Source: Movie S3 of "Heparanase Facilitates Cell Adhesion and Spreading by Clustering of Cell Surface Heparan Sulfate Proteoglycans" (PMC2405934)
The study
Heparanase is an enzyme that cuts heparan sulfate, and it also has reported non-enzymatic activities. The authors use KKDC, a synthetic peptide copying a heparin-binding domain of heparanase (residues Lys158-Asp171), to test what binding to cell-surface heparan sulfate does to cultured cells.

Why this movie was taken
It is the KKDC condition in a set of four; the others are scrambled control peptide, heparanase, and KKDC plus heparin. Rat C6 glioma cells were plated in a 6-well plate in complete medium, kept 20 hours in serum-free medium, then given the peptide. Single panel, transmitted light (looks like phase contrast), greyscale, no fluorescent marker. One representative field of six randomly chosen per well. The caption states one image every 10 min for 10 hours, but the file has only about 25 frames and no printed clock, so the real interval and span are unsure. No scale is given.

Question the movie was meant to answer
What, if anything, happens to the shape and behaviour of serum-starved C6 cells over time in the presence of the KKDC peptide?

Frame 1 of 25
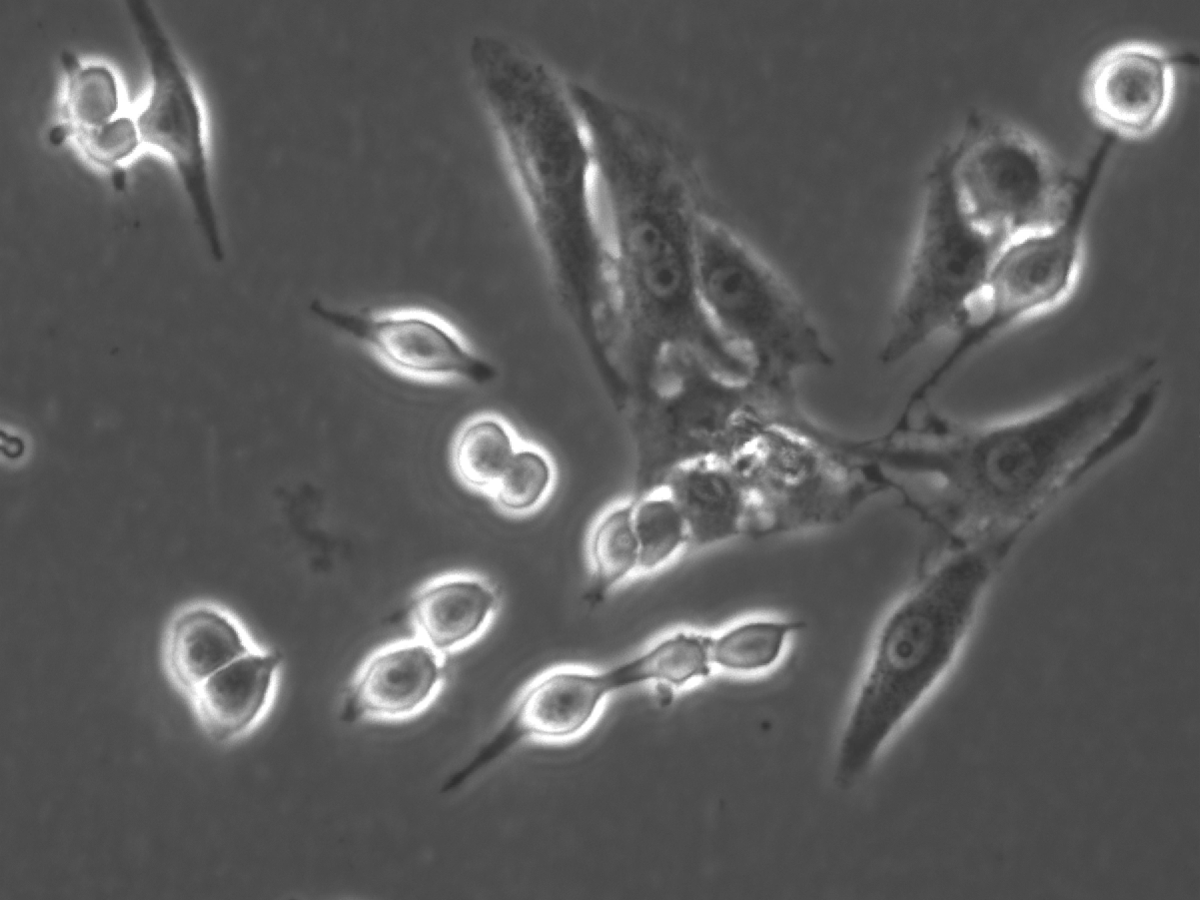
C6 glioma cells hold their shape through a balance between adhesion and contraction: integrins and syndecans, the membrane proteoglycans that carry heparan sulfate, grip matrix on the plastic, while Rac-driven actin pushes lamellipodia outward and Rho-driven myosin pulls the cell body in. In other cells, clustering syndecans through their heparan sulfate chains signals via PKC and Rac to promote spreading. KKDC has heparanase's heparin-binding sequence but no catalytic site, so it tests whether binding these chains, without cutting them, can shift that balance. Serum withdrawal removes growth factors and adhesive proteins such as vitronectin, lowering the background drive to spread.

At this first frame the population is mixed. Many cells are weakly spread: compact, thick bodies with strong phase halos, tapering into one or two thin processes and showing little lamella. Others, mostly in the central cluster and its neighbours, are already flat and thin enough to reveal nuclei and nucleoli, so spreading is not absent at the start. Several small cells sit in tight pairs, probably sister cells; the figure-eight pair may be finishing cytokinesis. The refractile, granular patch in the cluster could be a dying cell or heavily vesiculated cytoplasm. The compact cells, with most room to change, are the ones to follow.

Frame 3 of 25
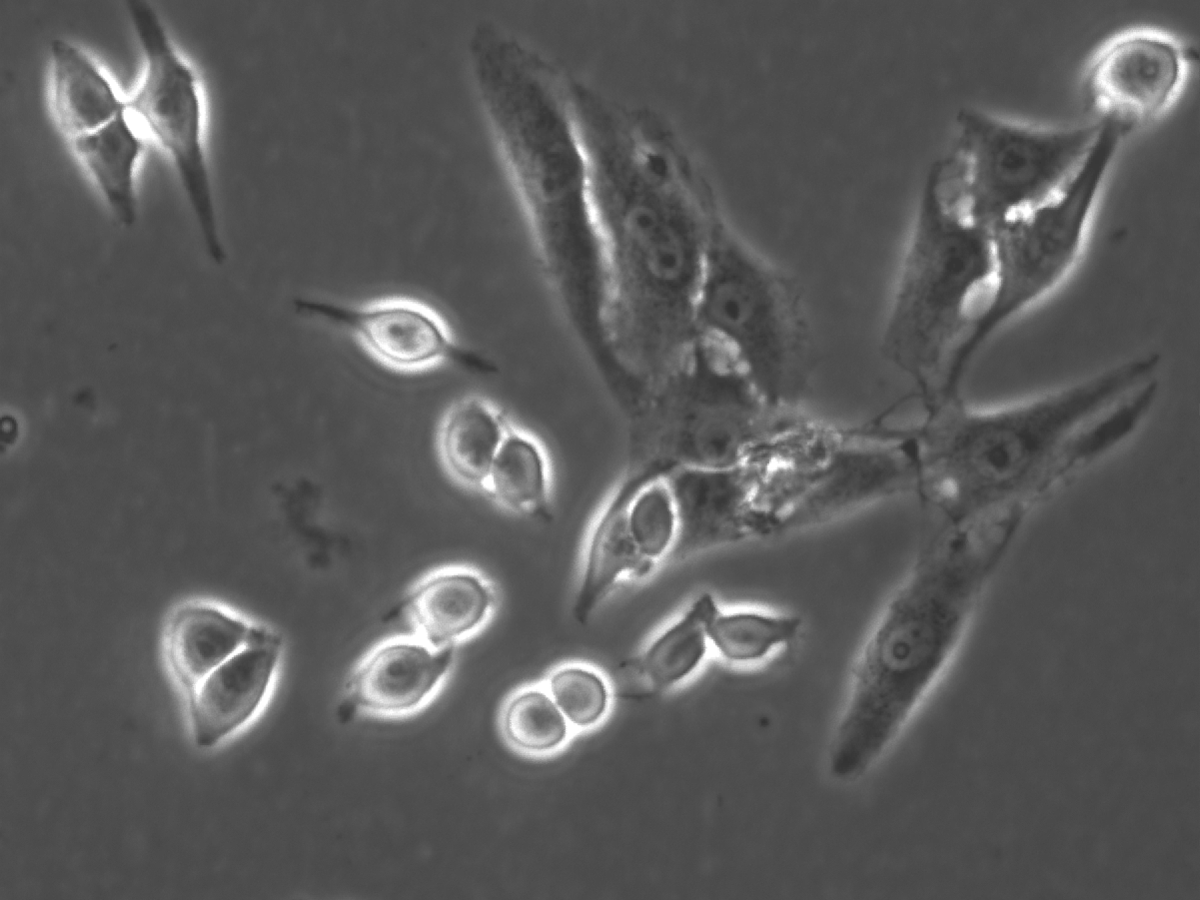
Spreading is gaining ground, but unevenly, and some of it looks like recovery from division. The blebbing pair beside the long bipolar cell has flattened into two tapered cells. The figure-eight pair has lost halo and put out a short process, which supports the idea that these are fresh daughters rebuilding adhesions. In the upper cluster, the thick, rounded cell flattened within one frame into a thin triangle with a visible nucleus, and its neighbour has thinned too; at the central cluster's tip, a compact cell has drawn out into a flat point. Rac-driven protrusion is probably outpacing contraction here; syndecan clustering by KKDC could help, but this field alone cannot separate that from normal respreading.

Division continues despite serum starvation: the tapered cell at the end of the chain was still spindle-shaped one frame ago and is now two round daughters. Rounding, chromosome segregation and cleavage in one interval suggest frames more than 10 minutes apart. The isolated bipolar cell and the two small pairs farthest from the cluster remain compact, so the response is not uniform.

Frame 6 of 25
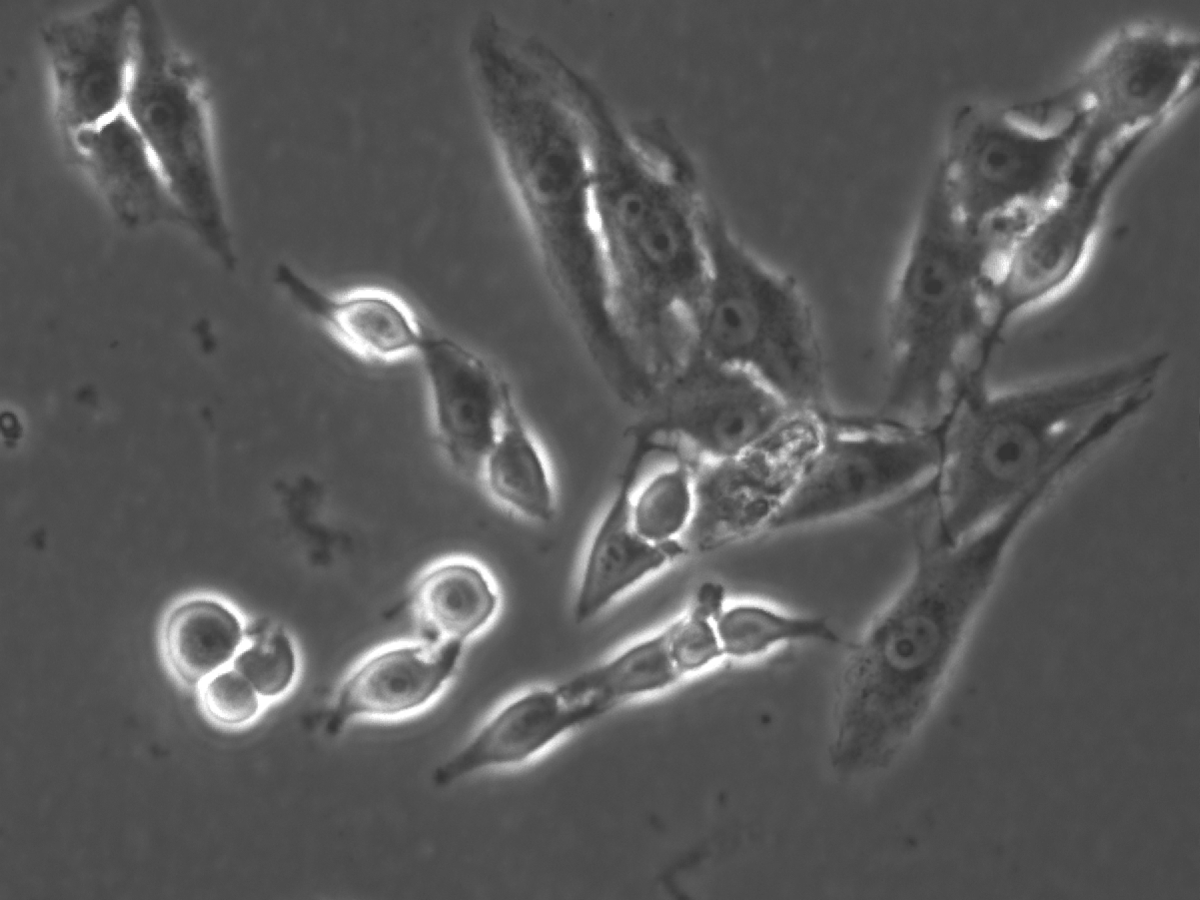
Spreading now reaches cells that were not seen to divide, so recovery from mitosis probably does not explain it all. The long bipolar cell beside the tapered pair has broadened and lost most of its halo, and so has the pair, leaving bright lines mainly where the three meet. At the edge of the upper cluster, the round cell flattened over three frames without splitting; its nucleus was already visible, arguing against mitotic rounding. Lamellar protrusion and new adhesions are probably outpacing cortical tension, as syndecan clustering would predict, though only the control movies can tie this to KKDC.

The figure-eight pair has responded unequally: the daughter nearer the isolated bipolar cell is now flat with a visible nucleus, while its sister stays thicker. That daughter had begun thinning before the bipolar cell's process reached it, so contact did not start its spreading, although it may have helped. The bipolar cell itself remains compact two frames after touching.

Cycling continues. The daughters at the chain's end became tapered within one frame, and one cell of the triangular pair has now apparently divided, giving a trio.

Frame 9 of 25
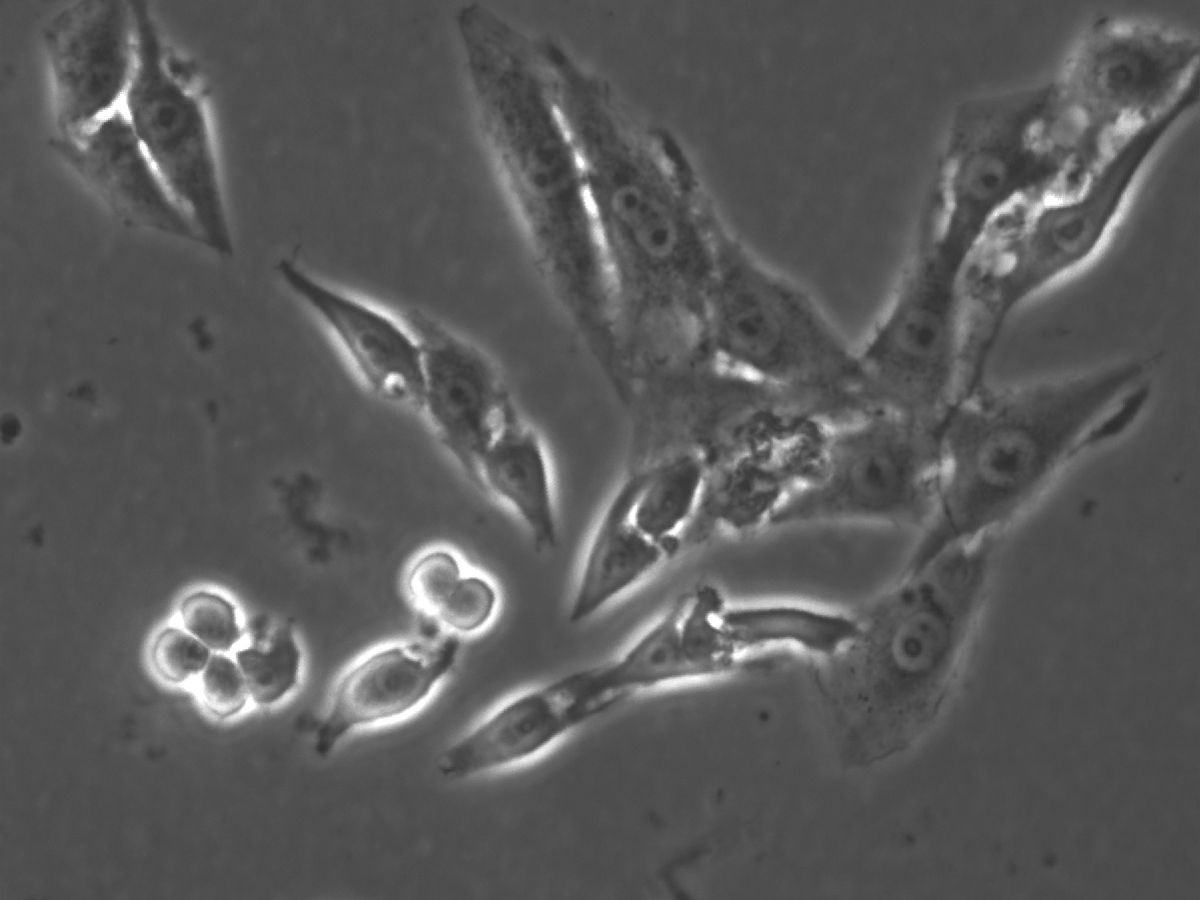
Spreading is reaching more cells that had held back, but not yet all of them. The isolated bipolar cell stayed compact for about three frames after its process met the figure-eight pair, shortened the gap to it, then flattened over about two frames into a thin spindle with a visible nucleus, closely apposed to its neighbour. Contact may have helped, through N-cadherin for instance, but the delay makes coincidence just as possible. The small cell enclosed at the central cluster's edge has changed little: its nucleus is clearer, but a bright rim still surrounds it.

Flat cells are reshaping too. The large cell below the cluster has withdrawn most of its long process and opened a broad basal lamella, probably as Rac-driven protrusion shifted to that side, while lamellae in the cluster have closed gaps toward the upper group.

Division continues and locally masks spreading. The round trio has become four cells. Above the oval cell, its partner began to spread with a visible nucleus, then within one frame became two round daughters, again suggesting long intervals. The quartet and the oval cell remain thick.

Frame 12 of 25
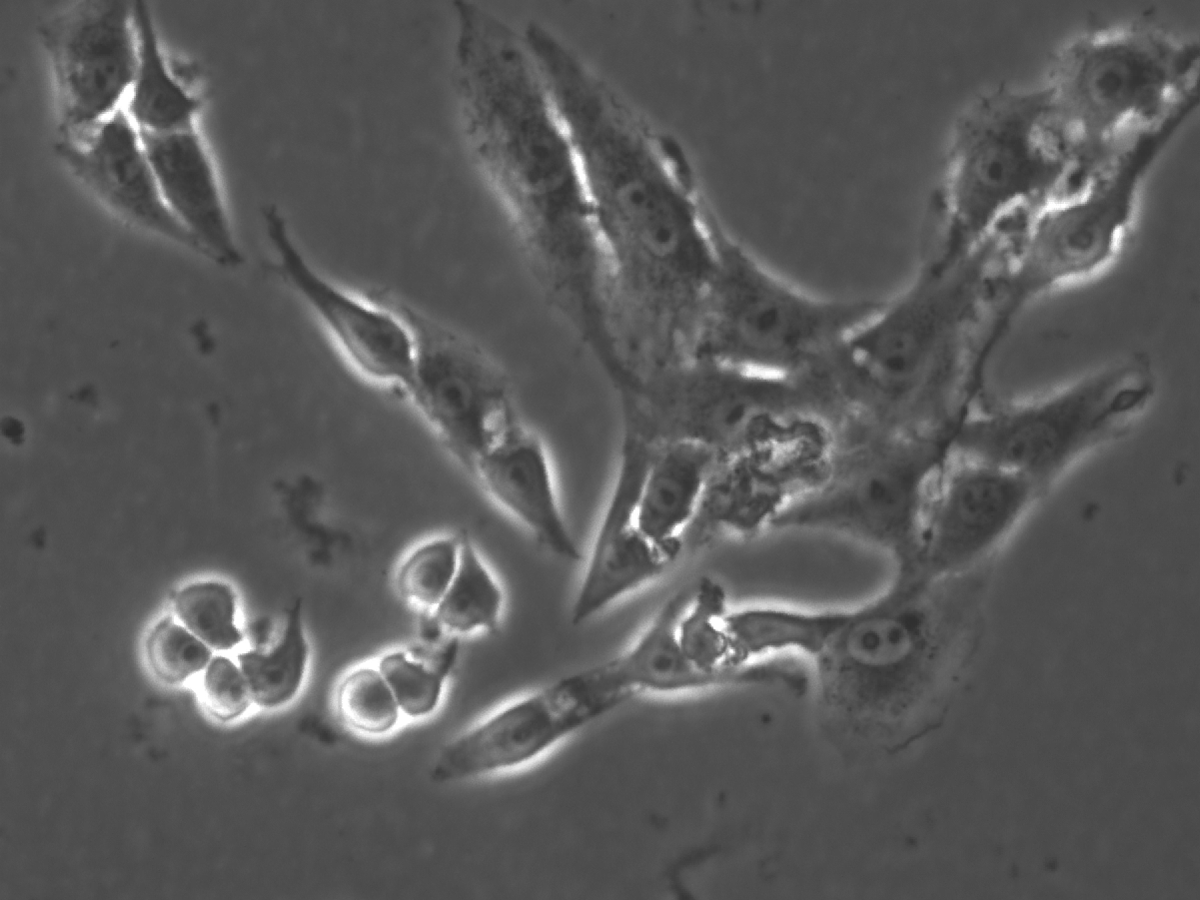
Division is now testing how well these cells can spread. A large flat cell beside the cluster, its nucleus still intact at the last note, pulled in its long process and became two round daughters within one frame, leaving a small remnant at the old tip. One frame later both had flattened again, and the upper daughter had extended back to the remnant, probably along retraction fibres or matrix left behind. Such rapid recovery suggests strong adhesion and protrusion, but it need not come from KKDC: in the study's control field, a flat cell also rounds, divides and flattens again within about three frames. Crowded neighbours may also help.

The same medium gives a different result in the small colonies: the round pair above the oval cell and most of the quartet are still compact three frames later, with only points extended. The oval cell has itself now divided, so its thickness need not have meant failure to respond. A cell of the far trio has also divided and its daughters stay tapered.

Non-dividing cells keep protruding: the large cell below the cluster has fanned out its thin lamella, and lamellae have partly filled the notch beneath the upper group.

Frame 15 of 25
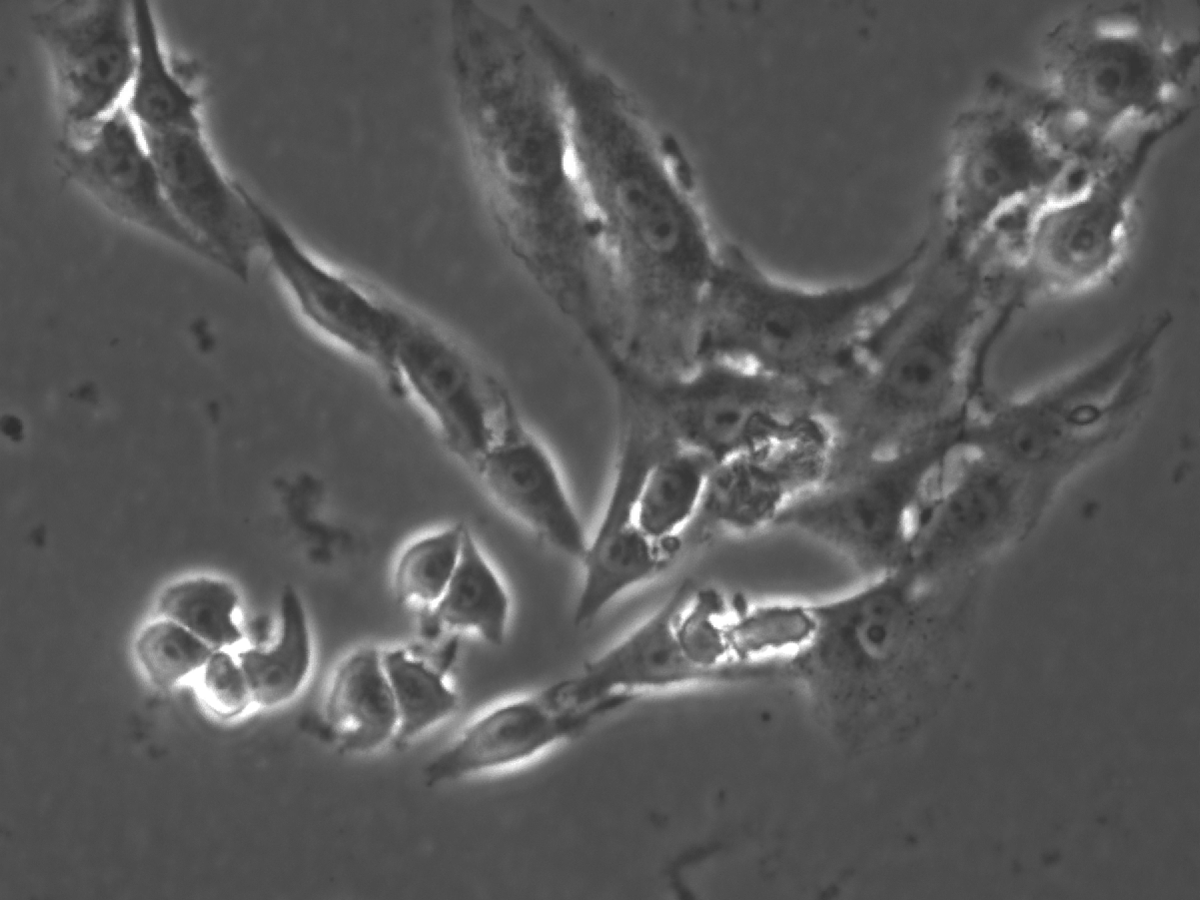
Protrusion is now turning separate spread cells into a connected network. The formerly isolated bipolar cell swings its upper process toward the upper colony and meets it, while the lower cell of its chain reaches the central cluster's pointed tip, so the chain spans both groups. N-cadherin could stabilise such contacts, though touching does not prove that junctions have formed.

The small colonies are less resistant than the last note suggested. The oval cell's daughters flatten within about two frames, losing halo and revealing nuclei, and the older pair above becomes more angular. The quartet stays mostly compact, so local adhesion or time since division still matters.

With no clear new division, mitotic recovery explains less of the remaining spreading. The flat daughter beside the cluster extends a pointed process past the old remnant, which shifts back toward its nucleus, perhaps carried by actin flow. Sustained Rac-driven protrusion fits heparan sulfate engagement by KKDC, but the scrambled peptide movie must test that.

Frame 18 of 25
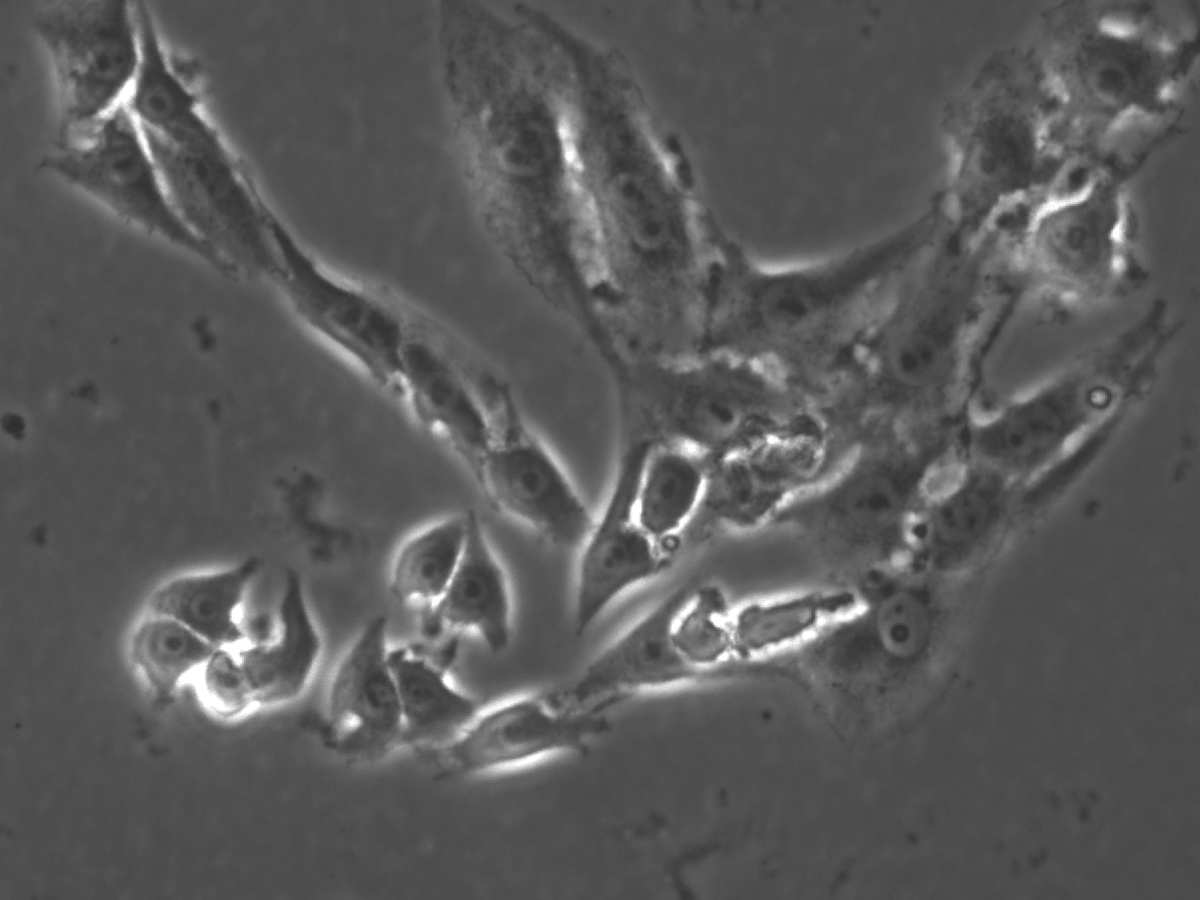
The last resistant colony is now yielding, so slow adhesion probably delayed spreading there rather than preventing it. In the quartet, the upper cell pushes out a point and the crescent-shaped cell broadens, while only the lowest cell keeps a strong halo. The oval cell's daughters extend too: one sends a point upward, and the other reaches the tapered cell below, whose opposite process has swung away from its former neighbour. No new division is evident, so respreading straight after mitosis does not readily explain these changes, though late recovery might.

The chain's join with the upper colony persists and tightens, as a stabilised contact would. Links are also being lost: the tapered cell's break from its old neighbour shows that retraction accompanies spreading. The large cell below the cluster loses its bright upper edge, probably because that margin thinned, while the thick cell beside it extends a stubby process.

The old remnant moves toward the process tip and then back, so my suggestion of steady inward actin flow now looks wrong.

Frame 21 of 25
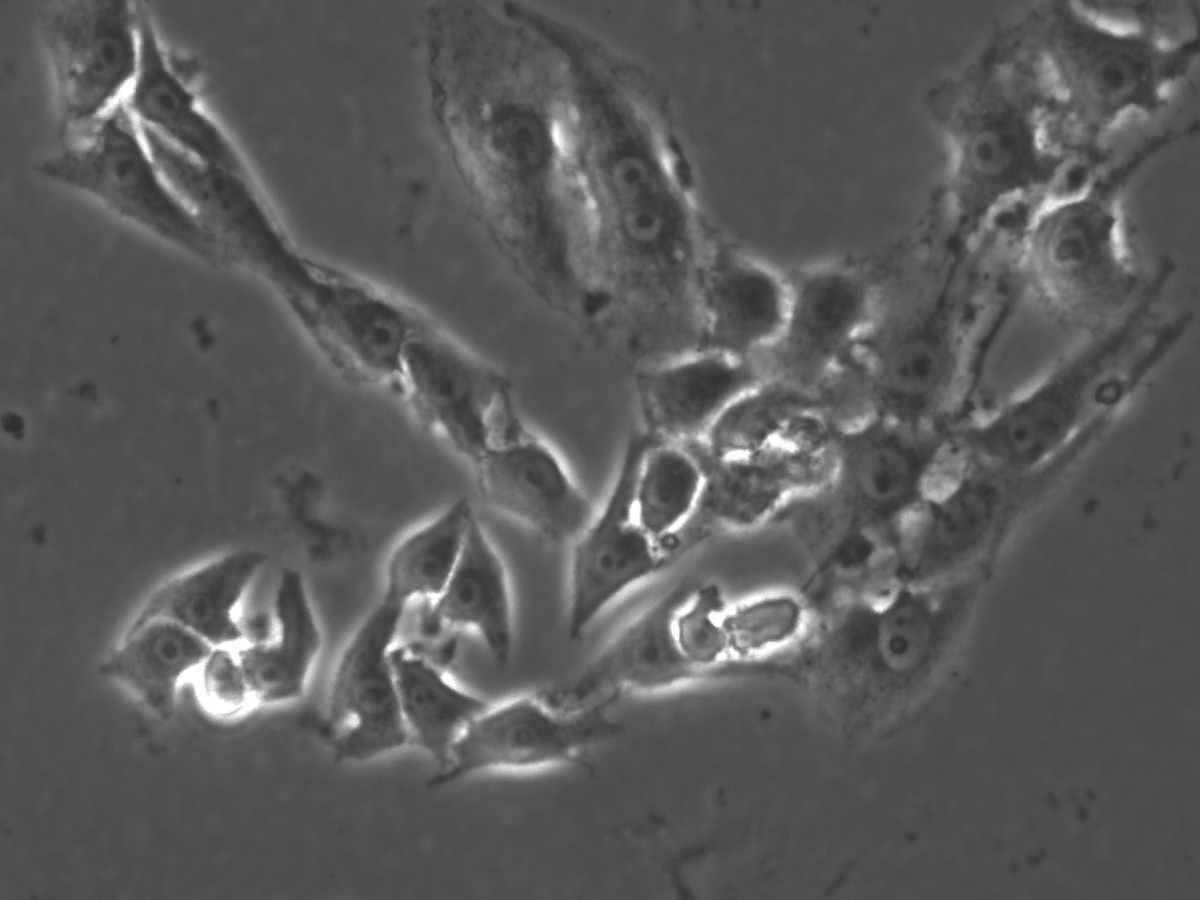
One flat cell at the top of the central cluster has divided and its neighbour probably has too, so being well spread does not take these starved cells out of cycle. The triangular cell, flat with a visible nucleus, became two thick daughters within one frame; by the next, their halos had weakened as they began respreading. The cell below rounded up at the same time and then apparently split into a tapered daughter and another against the granular patch. Mitotic rounding disassembles adhesions and stiffens the cortex, probably why the thin link to the large upper cell was lost, opening a gap.

Away from these divisions, spreading continues. One of the oval cell's daughters has reached the pair above, joining two small colonies, and two quartet cells lengthen their points while the lowest stays round. The flat daughters at the cluster's far edge extend further.

Not every protrusion holds: the thick cell's stubby process has been withdrawn, so it was no sign of lasting spreading. KKDC's own contribution remains unresolved.

